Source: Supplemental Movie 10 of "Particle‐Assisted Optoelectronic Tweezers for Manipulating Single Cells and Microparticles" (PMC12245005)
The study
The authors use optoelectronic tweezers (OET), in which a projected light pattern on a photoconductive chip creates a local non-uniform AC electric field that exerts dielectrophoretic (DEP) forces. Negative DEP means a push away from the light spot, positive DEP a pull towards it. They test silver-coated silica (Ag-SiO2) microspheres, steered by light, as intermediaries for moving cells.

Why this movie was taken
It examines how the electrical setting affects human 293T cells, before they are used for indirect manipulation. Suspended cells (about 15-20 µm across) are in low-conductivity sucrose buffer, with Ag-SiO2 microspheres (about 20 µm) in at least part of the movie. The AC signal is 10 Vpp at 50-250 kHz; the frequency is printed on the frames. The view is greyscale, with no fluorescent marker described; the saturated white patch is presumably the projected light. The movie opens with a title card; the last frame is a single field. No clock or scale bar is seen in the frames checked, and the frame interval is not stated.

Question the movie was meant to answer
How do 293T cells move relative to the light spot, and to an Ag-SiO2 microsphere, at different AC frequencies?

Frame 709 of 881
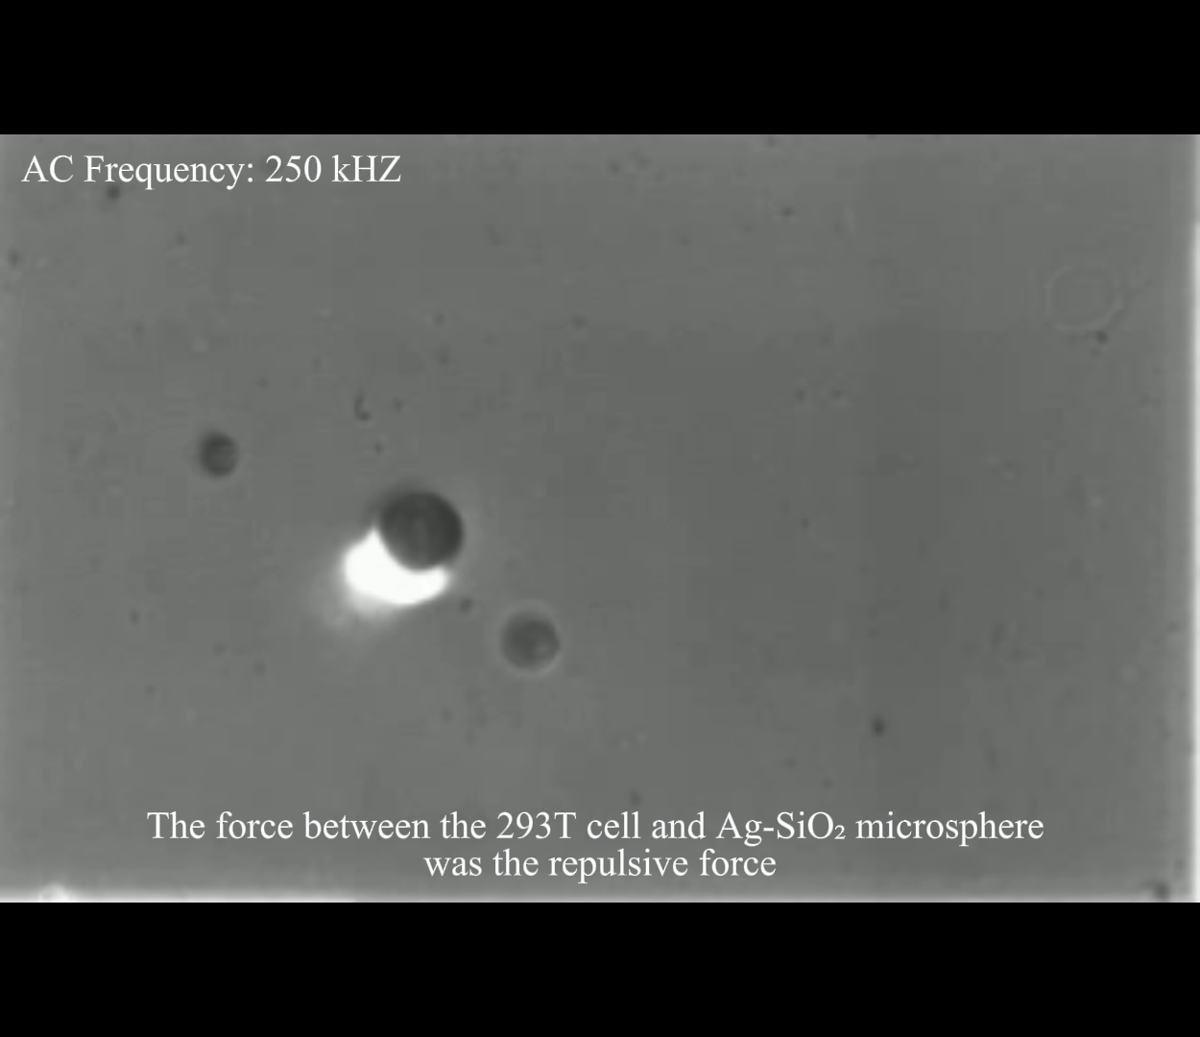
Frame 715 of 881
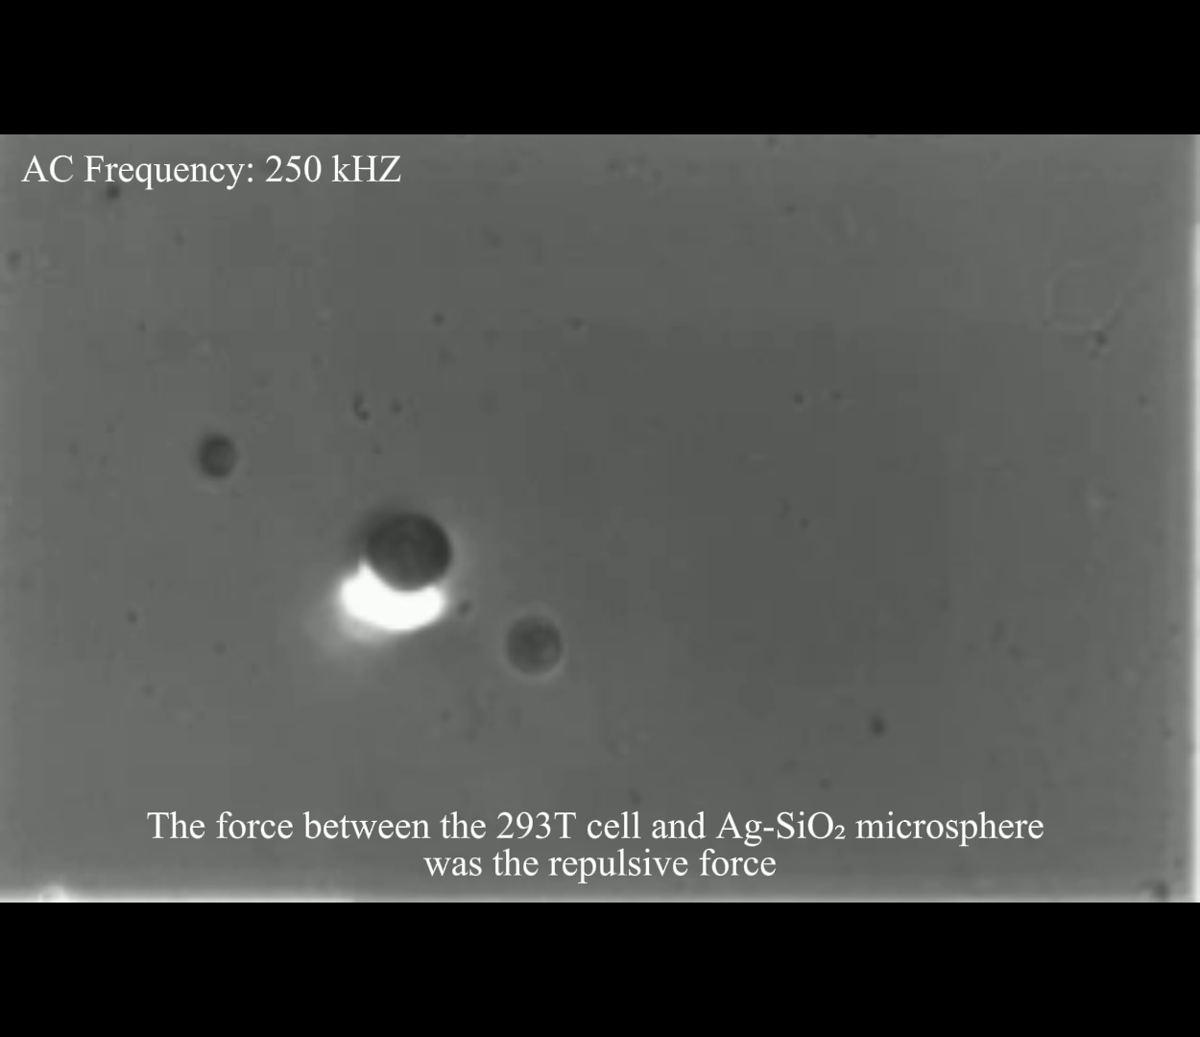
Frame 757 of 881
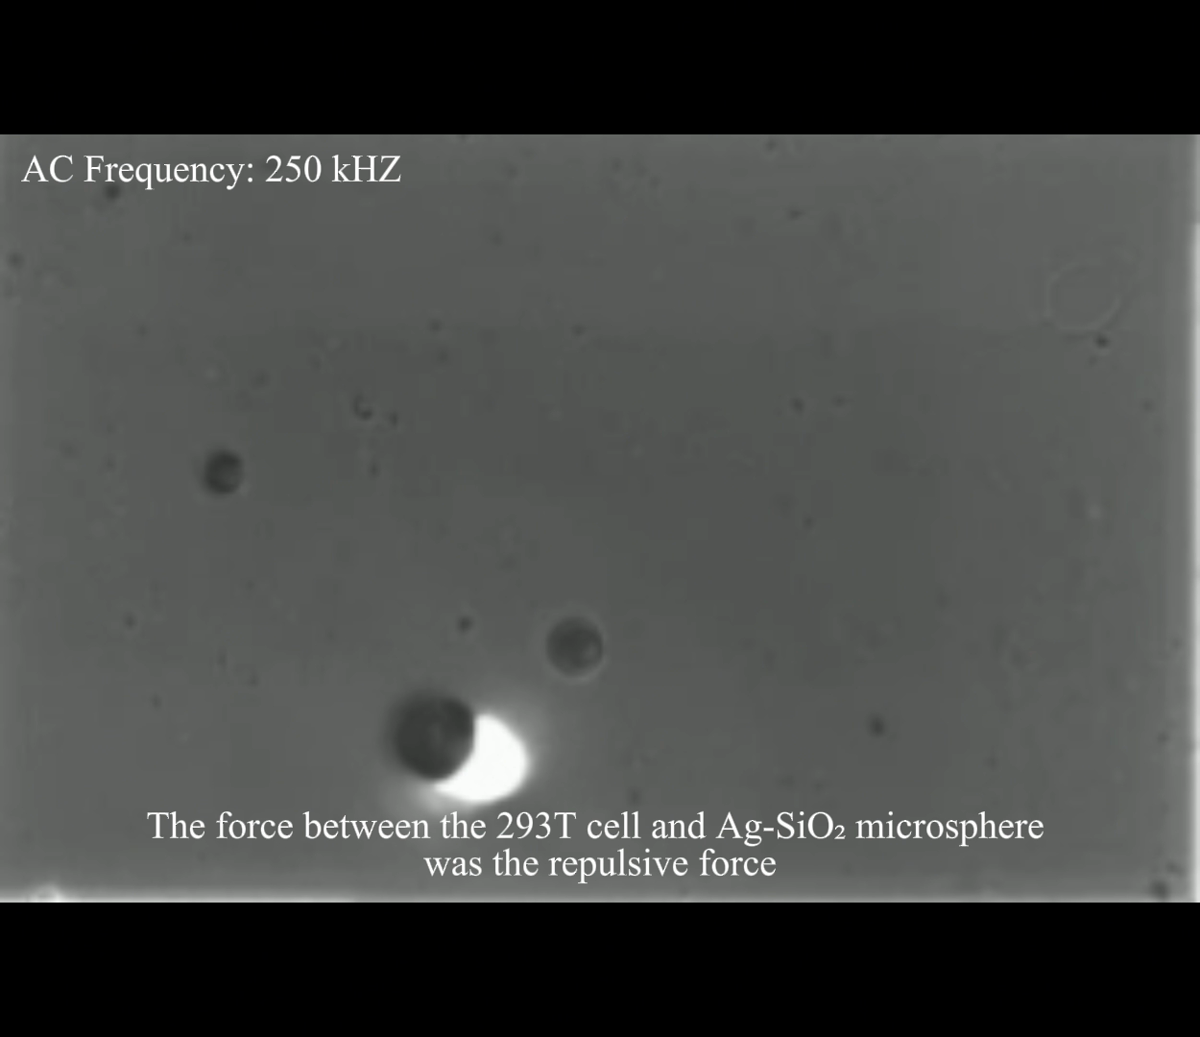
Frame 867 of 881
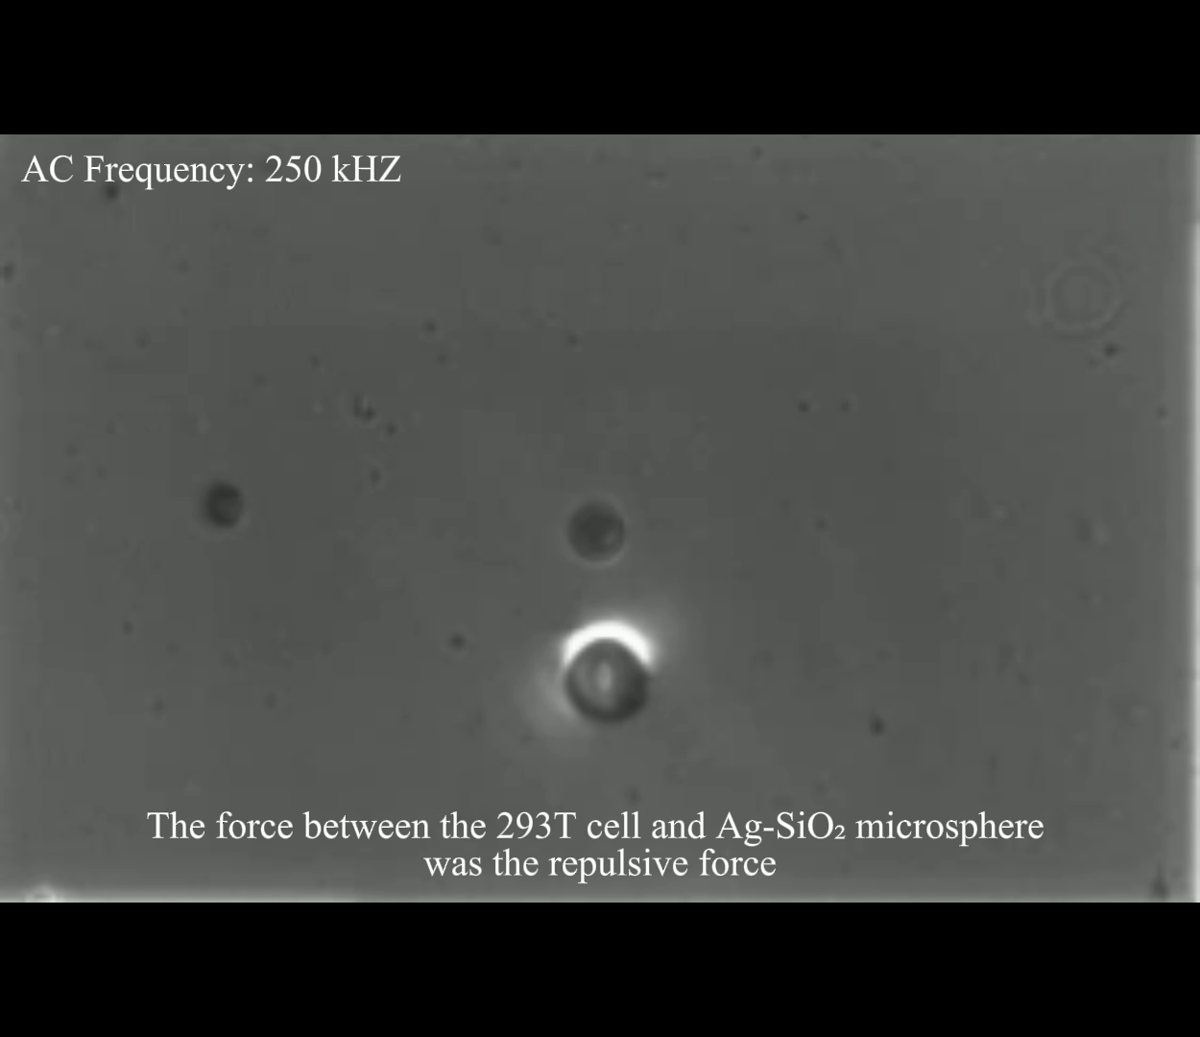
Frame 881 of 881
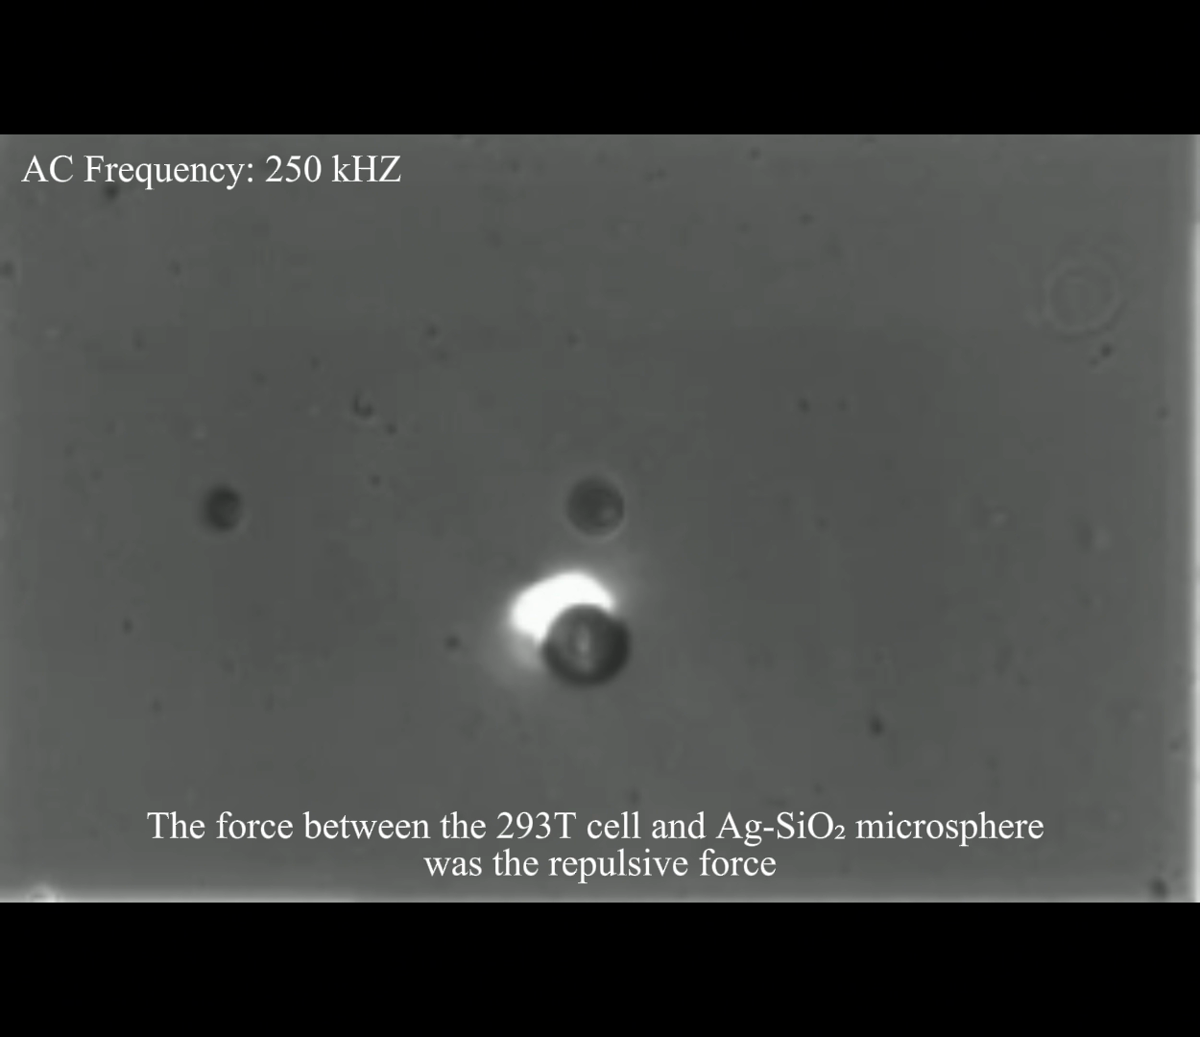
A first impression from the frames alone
Cell retreat speeds up when light is exposed beside the microsphere, not only when the gap shrinks. The notes attribute the 250 kHz retreat to parallel dipoles in cell and microsphere, which should depend mainly on their separation. By my rough reading, the separation averages about the same over 830-855 and 855-867. Yet the cell retreats at about 1.3 cell diameters per 100 frames while the light starts hidden under the microsphere (830), and about 2.8 per 100 frames once a crescent of light faces it (855-867). It stays fast to 881. Retreat was also fast at larger separation over 579-629, with much light exposed. Part of the push may therefore come from the exposed light, for example light-driven electro-osmotic or thermal outflow, or from the field the light adds around the microsphere. A confound is that light is exposed mostly when the microsphere is moving, so displaced liquid also rises.

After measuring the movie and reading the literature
Cell speeds up as light and bead approach
A cell pushed away by a light-steered silver bead really does speed up when light shows beside the bead, but the bead starts moving towards the cell at the same moment; in this one approach the bead's motion predicts the cell's speed better, while other footage does not tell bead motion and light apart.

The deciding test, a microsphere held still with centred and offset light and flow tracers, is missing, so the cause stays open.

At 250 kHz a human cell retreats from a silver-coated microsphere steered by light. The first reader noticed that the retreat quickens when a crescent of light appears between the two, although the gap is about the same. That is real in one cell and one approach: at 167 and 163.5 px the drift-corrected retreat rises from 1.11 to 1.69 px/frame, and separation alone explains almost none of it. It is not a splice or a playback change.

The crescent appears when the spot moves ahead to pull the microsphere, whose approach speed jumps from about 0.2 to 2.3 px/frame. In 780-877, separation plus approach speed leaves an error of 0.048 px/frame, separation plus light offset 0.137. Across three kept frames at the end, exposed light nearly doubles at constant approach speed and the cell does not speed up. The fitted coupling, 0.32-0.39, is of the size expected from liquid pushed ahead of a sphere, 0.23-0.39. Flow was not measured.

Against this, approach speed clearly wins in only one of four stretches. Light offset fits better in 545-703 and in Movie 12, and 719-779 cannot choose. Even in 780-877 the two correlate at 0.91-0.92, and with least smoothing the interval for approach speed touches zero. Without drift correction, exposed area keeps a positive effect over 719-877. In Movie 12 the gap is 110-116 px when light leads towards the cell and 83-87 px otherwise, but the first are all upward runs and the second all downward. Field strengthened by off-centre light therefore remains possible, about one in four.

Outflow from light alone is less likely. With the spot alone, the cell moved only about 0.2-0.3 px/frame faster than drift at 147-153 px, not outward at about 91 px, and was then drawn in. That is one light-only approach.

The paper models more light as weakening the repulsion (Fig 5E), plots gap against speed (Fig 6H), mentions hydrodynamic interference for its Fig 3 test, and uses a quasi-static balance. What is left as new is a partial split between approach speed and light for one cell. If the speed term is flow, forces inferred from cell speed while the microsphere moves would be too high. This is a useful caveat, not a new force.

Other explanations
1. Off-centre light strengthens the microsphere's field and repulsion: about 25%. For: offset fits better in 545-703 (0.123 against 0.171 with bystander drift) and in Movie 12 (0.462 against 0.499 with free drift, larger gap without), with a positive coefficient kept when speed is included. In Movie 12 the gap is 110-116 px when light leads towards the cell by 26 px and 83-87 px when it leads by -3 to 9 px. Against: in Movie 12 all wide gaps are upward runs and all narrow ones downward; one downward run with partly leading light (416-430) kept 87 px; painted trails hide light and blur microsphere tracking. The 780-877 fit needs no such term. The paper's model (Fig 5E) has more light weakening repulsion.

2. Outflow from light alone, electro-osmotic or thermal: about 7%. For: with the spot alone, the cell exceeded bystander drift by about 0.2-0.3 px/frame at 147-153 px, though frequency may still have been settling. Against: about zero or slightly inward at about 91 px, then drawn into the spot; the extra needed is about 0.6 px/frame with the crescent 110-120 px away. One cell, one light-only approach.

3. A mixture of approach speed and light, or an unmeasured change such as microsphere height: about 5%.

4. Separation alone, under 2% (R2 about 0.12 in 780-877). Playback, splice or drift artefact, under 3%.

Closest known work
Nearest opened: PMC12245005 (source). Same system; separation-dependent repulsion, modelled effect of light, gap against speed, and hydrodynamic interference mentioned. It does not separate microsphere speed, light offset and separation; that split, for one cell, is all that is left as new. PMC5013433 (opened, keyword passages): silver-coated beads in optoelectronic tweezers with enhanced field at the shell; no cell pushed by a bead in what I read. PMC8306084 (opened, keyword passages): simulated light-actuated AC electro-osmosis with vortices at light/dark boundaries; no beads or cells in what I read. PMC12462561 (abstract opening only): undesired hydrodynamic coupling between nearby particles in thermoviscous flows. PMC6187325 (abstract opening only): dielectrophoretic plus hydrodynamic forces between two particles, DC, numerical. Fluid dragged by a driven sphere is established knowledge.

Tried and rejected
Separation-only, exposed-area, light-offset, microsphere-speed and combined models, with bystander, zero or free drift and several smoothings. Results against microsphere speed: exposed area beat it in 545-703 already in a check (0.142 against 0.164); with a tangential flow term, offset won in 719-877 and 545-703 and the Movie 12 speed coefficient was near zero (0.03-0.04, intervals -0.07 to 0.12). With radial coupling only, the Movie 12 coefficient is 0.34-0.71 (free or no drift) at most settings, so it depends on model form. Free drift raises the 780-877 cross-validated error of the speed model to 0.106, still below offset (0.279). Cell tracking under the light after about frame 479 failed and was not used. Movie 11 was not tracked: four small panels with painted trails. Movie 4 (bare microspheres) was only checked for duplicate frames.

